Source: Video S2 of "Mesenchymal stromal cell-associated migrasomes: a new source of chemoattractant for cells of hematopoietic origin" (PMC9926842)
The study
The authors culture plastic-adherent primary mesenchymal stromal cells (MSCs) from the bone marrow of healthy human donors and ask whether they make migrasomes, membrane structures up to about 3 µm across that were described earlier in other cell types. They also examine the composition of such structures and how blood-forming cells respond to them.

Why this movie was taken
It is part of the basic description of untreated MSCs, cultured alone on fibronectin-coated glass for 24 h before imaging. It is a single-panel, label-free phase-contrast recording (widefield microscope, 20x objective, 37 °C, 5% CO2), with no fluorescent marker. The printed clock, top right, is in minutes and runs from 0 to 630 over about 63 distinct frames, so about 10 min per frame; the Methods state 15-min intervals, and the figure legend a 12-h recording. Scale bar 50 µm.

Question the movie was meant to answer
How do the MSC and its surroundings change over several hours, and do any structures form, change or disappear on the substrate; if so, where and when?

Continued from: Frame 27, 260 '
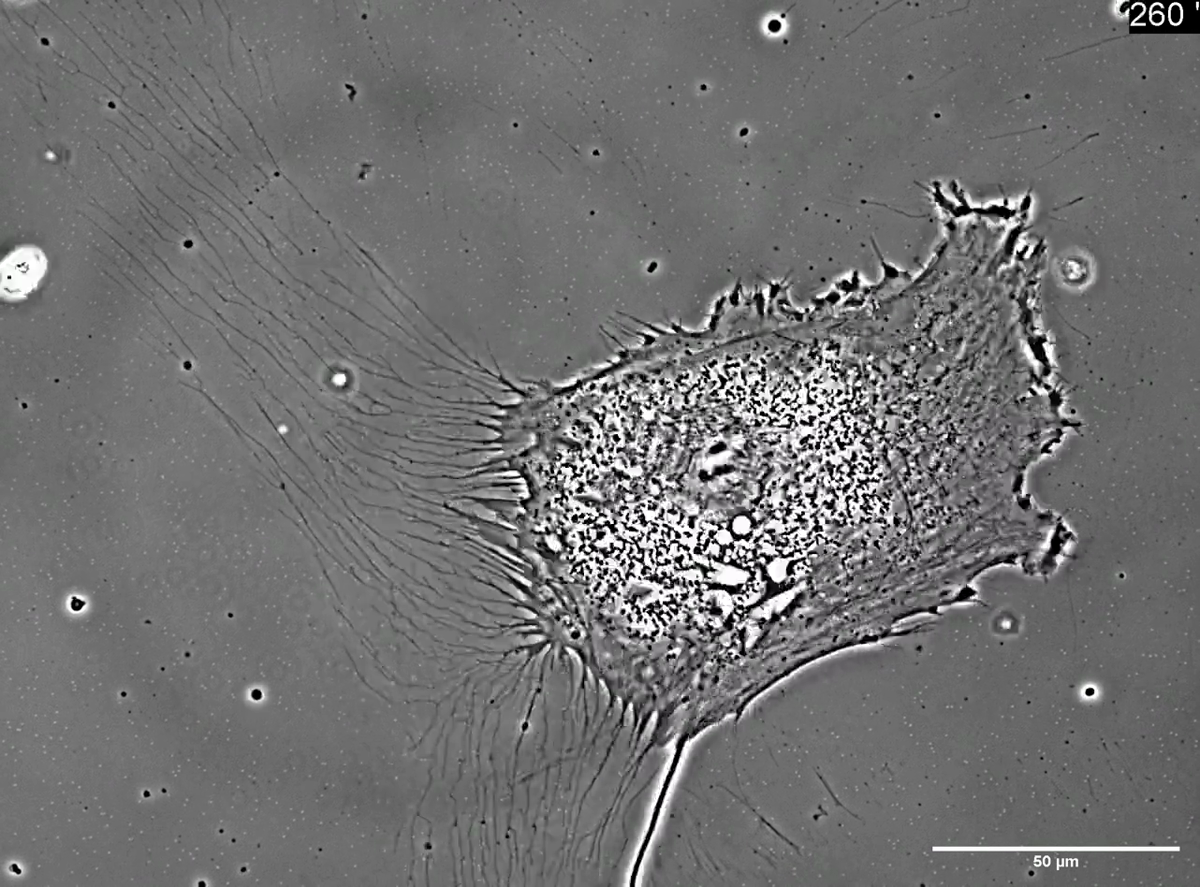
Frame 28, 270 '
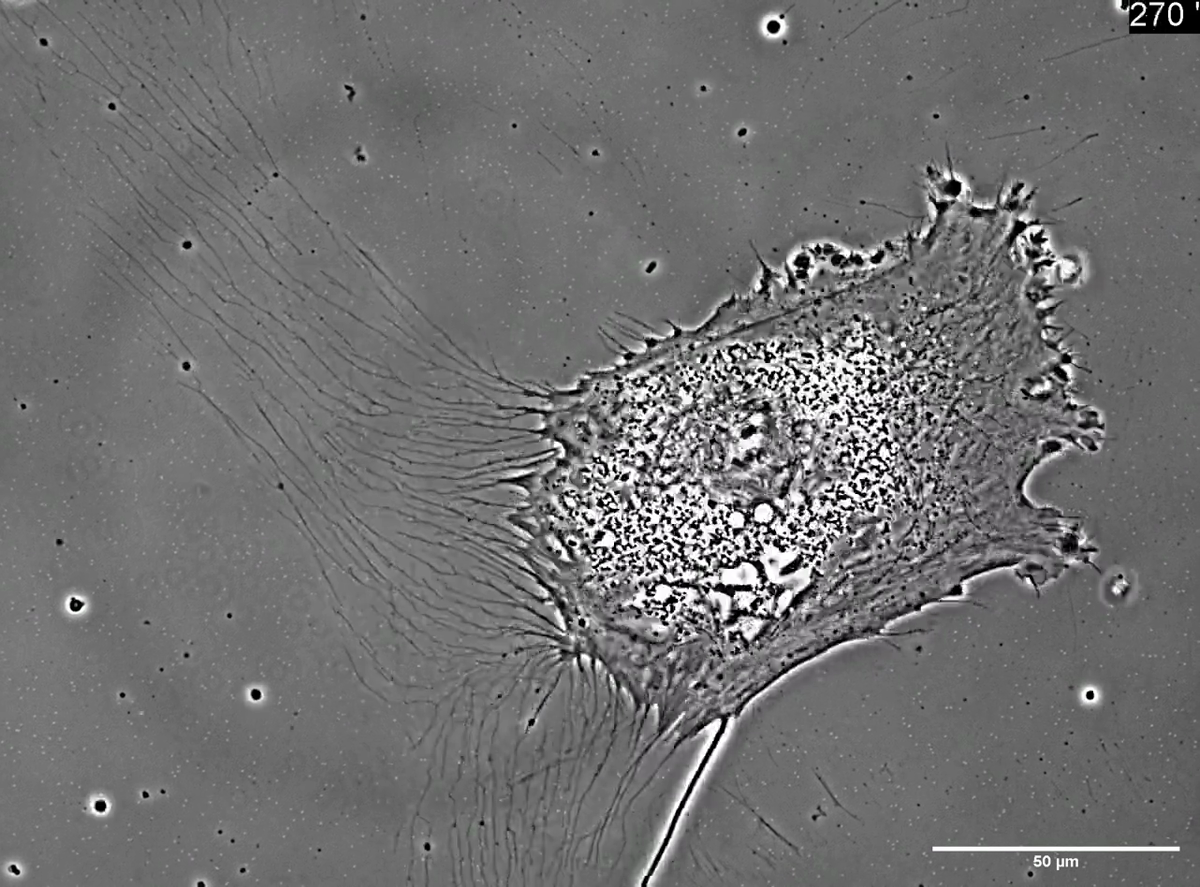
The stromal cell takes another body-led step: its nucleus advances about 8 µm in 10 min, while the rear edge withdraws about 6 µm and the front gains 5–6 µm only on its central lobes. The cord's base swings forward almost 10 µm and the cord stays straight, so it still looks tensioned by a distant anchor.

Protrusion keeps moving ahead of the nucleus. Most of the spiky rearward ruffles on the flank retract, and a thick, folded ruffle now lines the more forward part.

The irregular clear compartments rearrange and widen behind the two vacuoles, which stay round. Their angular outlines favour cytoplasm strained apart between fibre bundles, or membranes deformed by them, over free osmotic swelling.

The rear fibre carrying the dark bead tilts as its root is carried forward, yet the bead shifts only about 2 µm, so it is still held for now and a pinned knob of cytoplasm fits it well. On the older fibres the two largest fork bodies stay at about 1.8 µm, having probably reached their final size, while a dark speck appears at the bend of a fibre that was bare before.

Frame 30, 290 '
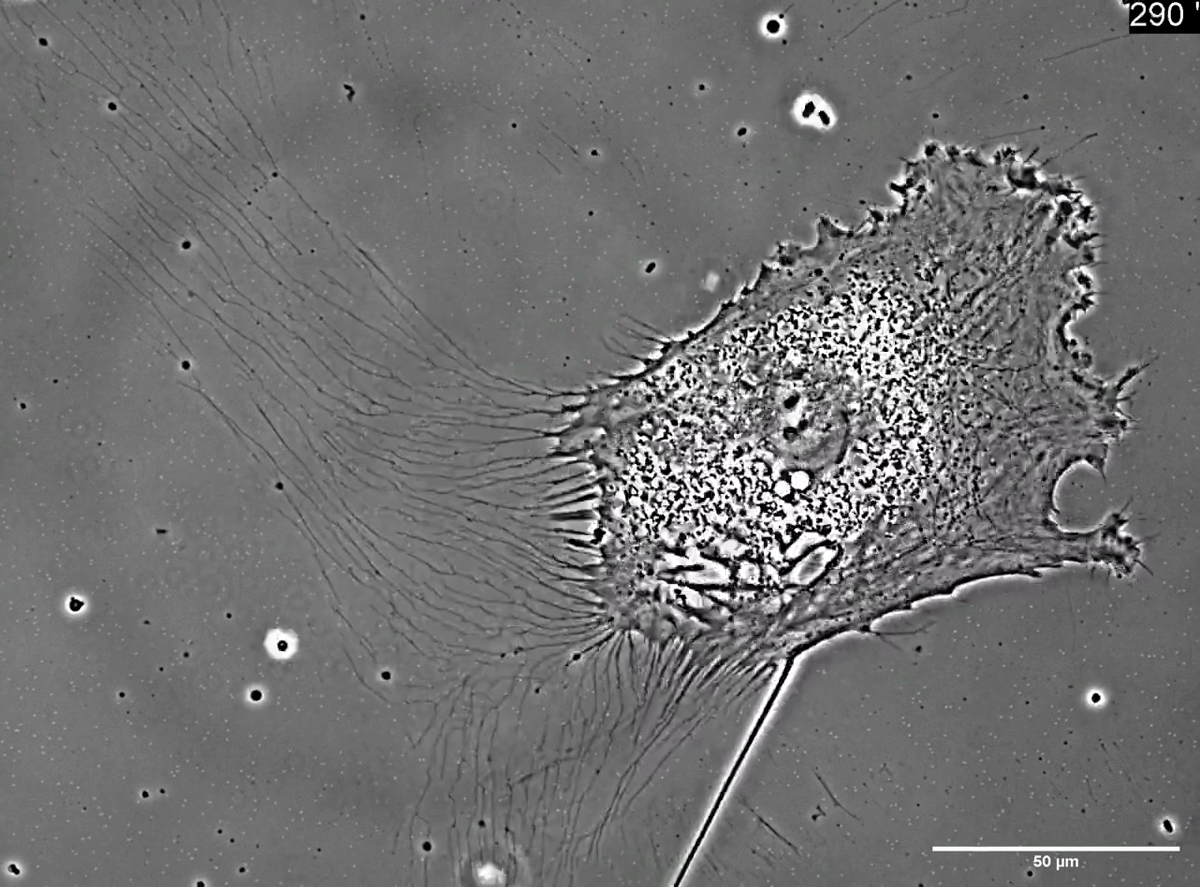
The stromal cell releases its rear in one sharp step while its front spreads. Until 280 min the rear edge barely moves. It then withdraws about 12 µm in 10 min and the cord's base jumps about 14 µm, whereas the nucleus advances only about 10 µm over the whole interval. Probably several rear adhesions yield together to built-up myosin tension, leaving a straighter edge with a dense comb of parallel fibre roots.

The front broadens into a ruffled fan, gaining about 10 µm at its upper corner and lower arm. The notch between lobes rounds into a smooth bay, as expected of an edge under tension between adhesions. The clear compartments lengthen alongside one another, which further supports strain.

The dark bead is carried about 15 µm with the cell, mostly after 280 min, so it behaves as a knob of cytoplasm on a retracting spike and not as a migrasome. On the old fibres, by contrast, the speck at a fibre bend swells in place from about 0.7 to 1.8 µm, and another body rises from a bare fibre to about 1.2 µm. Both probably are migrasomes growing where the cell left hours or tens of minutes ago.

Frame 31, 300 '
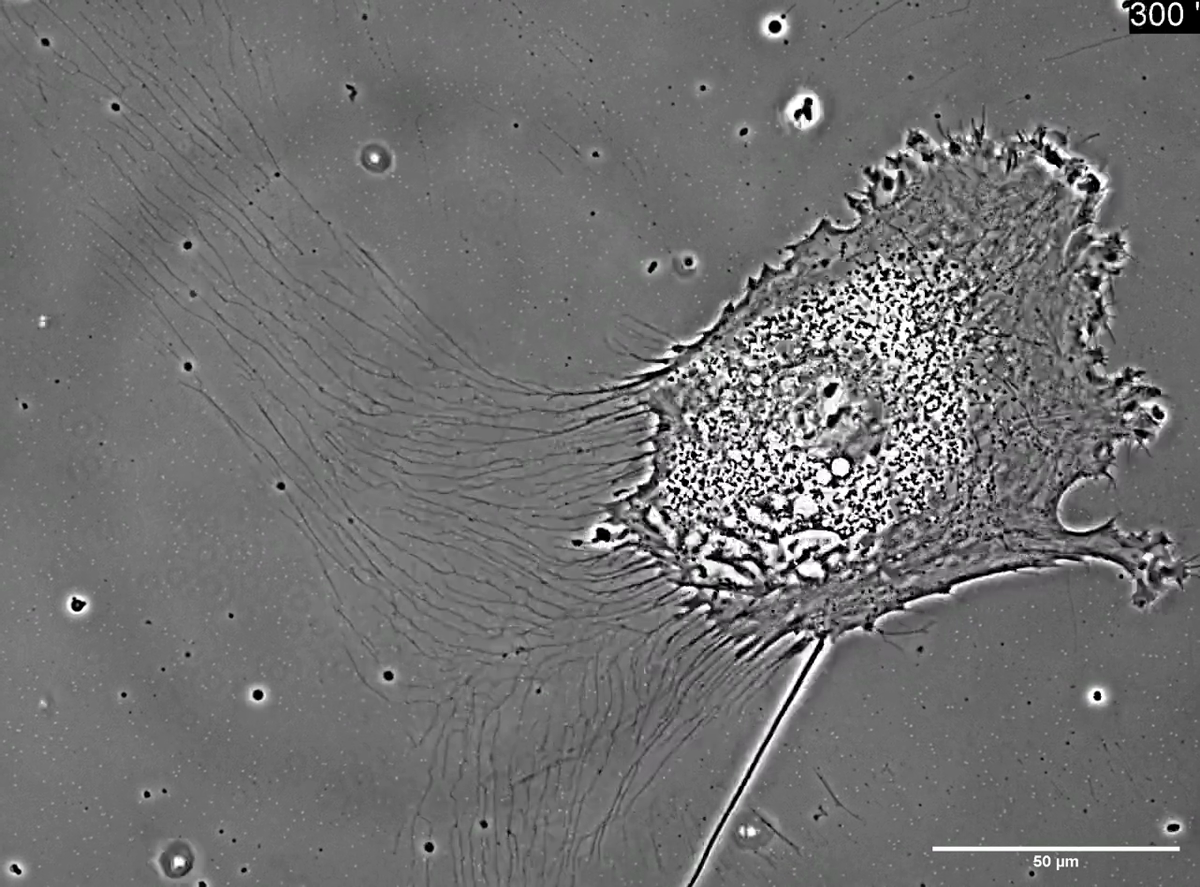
The stromal cell follows its rear release with another step, and the whole body moves. The rear edge withdraws about 12 µm in 10 min, the nucleus advances about 8 µm and the cord's base about 7 µm, while the front gains 5–6 µm along much of its ruffled rim and up to 10 µm at its lower arm. The thick roots of the upper rear thin into fine parallel fibres spanning the vacated strip, as expected if stretched edge membrane is drawn into tethers once cytoplasm leaves.

One rear corner lags behind as a tapered, phase-bright tag with a dark core about 3 µm wide. A dark spot lay near there inside the edge at 290 min, so this is probably a thick piece of cytoplasm left at a stubborn adhesion. Its broad link to the body does not fit a migrasome on a fibre. The earlier bead is no longer distinct.

Away from the edge, the migrasome-like bodies keep enlarging: the one at the fibre bend reaches about 2 µm, and another fibre junction swells from about 0.7 to 1.2 µm in this step.

The clear compartments become shorter and rounder, so strain alone no longer explains them well; vesicle remodelling may contribute.

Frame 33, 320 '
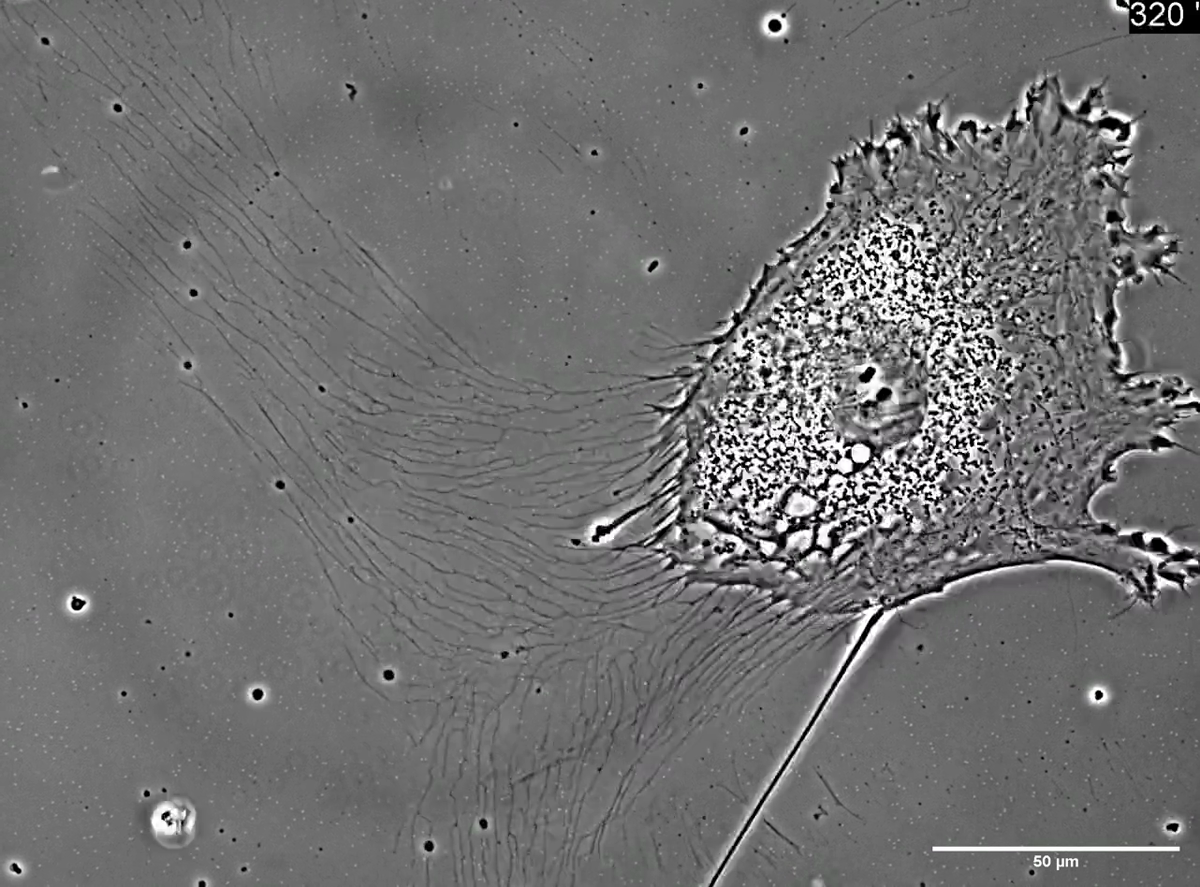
The stromal cell slows its body while its front keeps spreading. The nucleus advances about 8 µm in 20 min, roughly half the pace of the previous step, and the rear edge withdraws 6–7 µm. The upper front corner gains about 12 µm, and the central lobe and lower arm reach the edge of the field. The cord's base slides about 14 µm forward, and its straightness suggests that tension remains.

The lagging rear corner stays put as the edge recedes, so its broad link thins to a dark stalk about 10 µm long with a swollen end. It does not bulge further, so cytoplasm trapped at an adhesion fits better than migrasome growth.

The field of older fibres is now the site of slower change. Several junction bodies widen, one from about 1.0 to 1.4 µm and another from 1.6 to 1.9 µm, and a new one appears at about 1 µm on a fibre that was bare at 300 min. Probably membrane is still collecting in these fibres after the cell has gone.

The two nucleoli change orientation progressively, suggesting that the nucleus turns. The clear compartments stretch again, then become rounder and clustered, consistent with both strain and vesicle remodelling.

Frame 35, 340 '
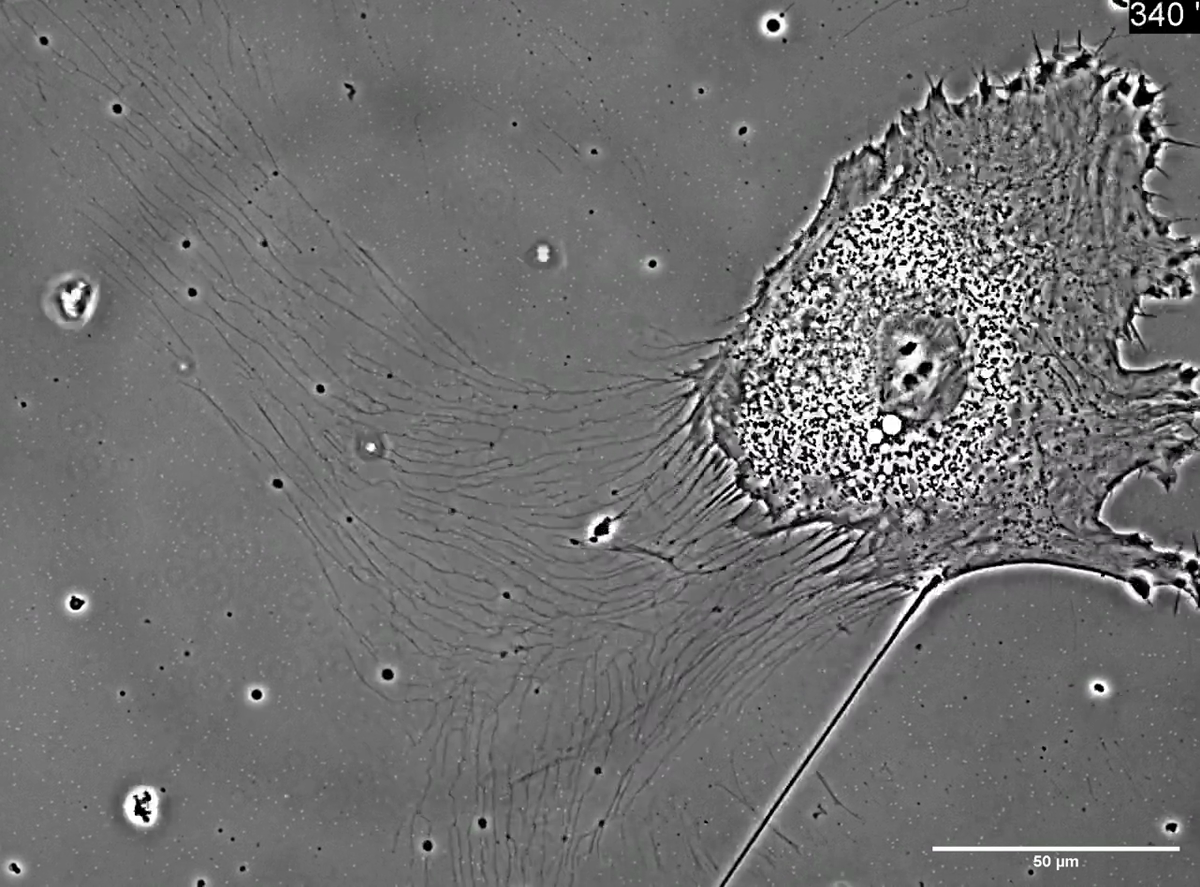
The stromal cell pulls its lower rear corner free and leaves part of it behind. Most of the corner's roughly 15 µm withdrawal occurs by 330 min, when the cord's base also jumps about 9 µm; both then slow. The nucleus follows by about 10 µm, consistent with several rear adhesions yielding to myosin tension. The vacated strip fills with tapered roots that thin into parallel retraction fibres.

The tag's thick stalk shrinks and is gone by 340 min. Its dark core, about 3 µm long, rounds up almost in place, with at most fine fibres linking it to the cell. It is now a substrate deposit, but it formed by tearing off a cytoplasmic corner, unlike a migrasome swelling on a fibre.

Migrasome-like growth on the fibres peaks: four more junctions swell to 1.2–1.7 µm by 340 min and earlier bodies widen. One fork body, dark and 1.8 µm wide until 330 min, turns bright at 340 min, as a body does when it lifts above focus, so it has probably come off the glass. A large particle does settle on bare glass, but it arrives at full size.

The clear compartments largely vanish as the corner collapses, while the two round vacuoles persist, which again favours strained cytoplasm. The front advances about 6 µm at its top.

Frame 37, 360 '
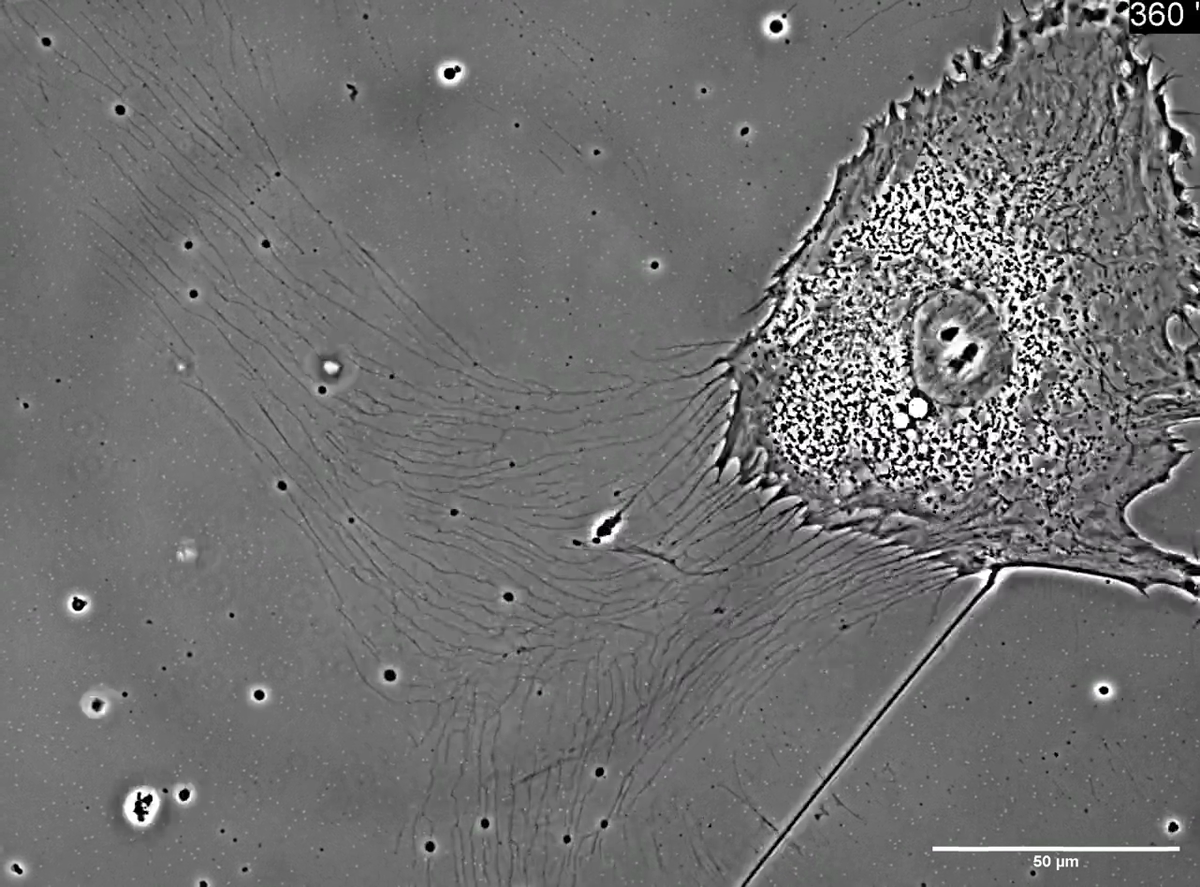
The stromal cell settles back into steady translocation, with front and rear moving nearly together. In 20 min the nucleus advances about 8 µm, mostly in the first half, while the rear edge withdraws 7–8 µm and the upper front gains about 8 µm. The cord's base slides about 12 µm at an even pace, so the cord probably remains under tension. Actin protrusion broadens the front: its deep notch rounds, then nearly closes to a small gap, and blunt ruffles replace many fine spikes along the upper rim.

At the rear edge, tapered roots keep thinning into parallel retraction fibres that carry no swellings yet. On the older fibres the swellings keep growing: several that were 1.2–1.5 µm at 340 min are now 1.7–2.0 µm, and another body appears at a looped fibre end, about 1.2 µm wide. The lifted fork body sways above focus at its old place, so something still tethers it.

The torn-off deposit lengthens from roughly 4 to 6 µm, aligned with a fibre running to the cell. It is therefore probably still tethered and being stretched, so its earlier rounding did not mark full release. It looks like strained cytoplasmic residue.

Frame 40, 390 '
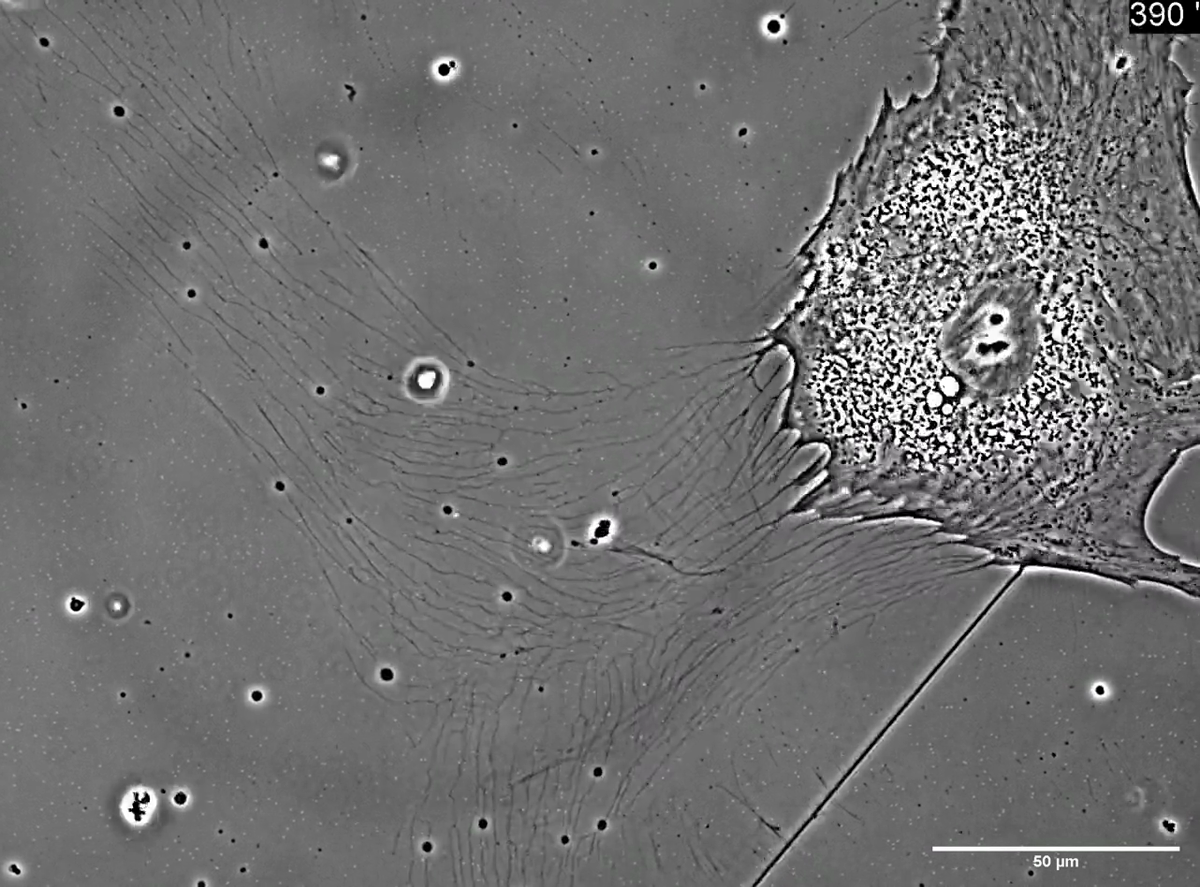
The stromal cell is turning its advance toward its upper lamella while the rear pulls in. Between 370 and 380 min this lamella spreads past the field edge and its side rim opens outward by 10 µm or more. Long striations, probably stress fibres, line up beneath it. The nucleus gains only 7–8 µm in 30 min, keeps turning and becomes more tapered.

The rear corner withdraws about 10 µm. By 390 min the edge has sunk into smooth, bright-rimmed arcs between long spikes, as expected when contractile membrane pulls in around adhesions that still hold. The cord's base slides about 6 µm by 380 min, then stalls.

The newest retraction fibres lengthen without swellings, but bodies on older ones still enlarge, one from about 1.2 to 1.9 µm and another from 1.0 to 1.4 µm. The lifted fork body disappears by 380 min, leaving a small knot on its fibre. It has probably detached and floated off, as free migrasomes can.

The torn-off deposit shortens from about 6 to 4 µm, mostly by 370 min, and its fibre to the cell is no longer distinct. The tether probably broke or slackened, letting stretched residue recoil.

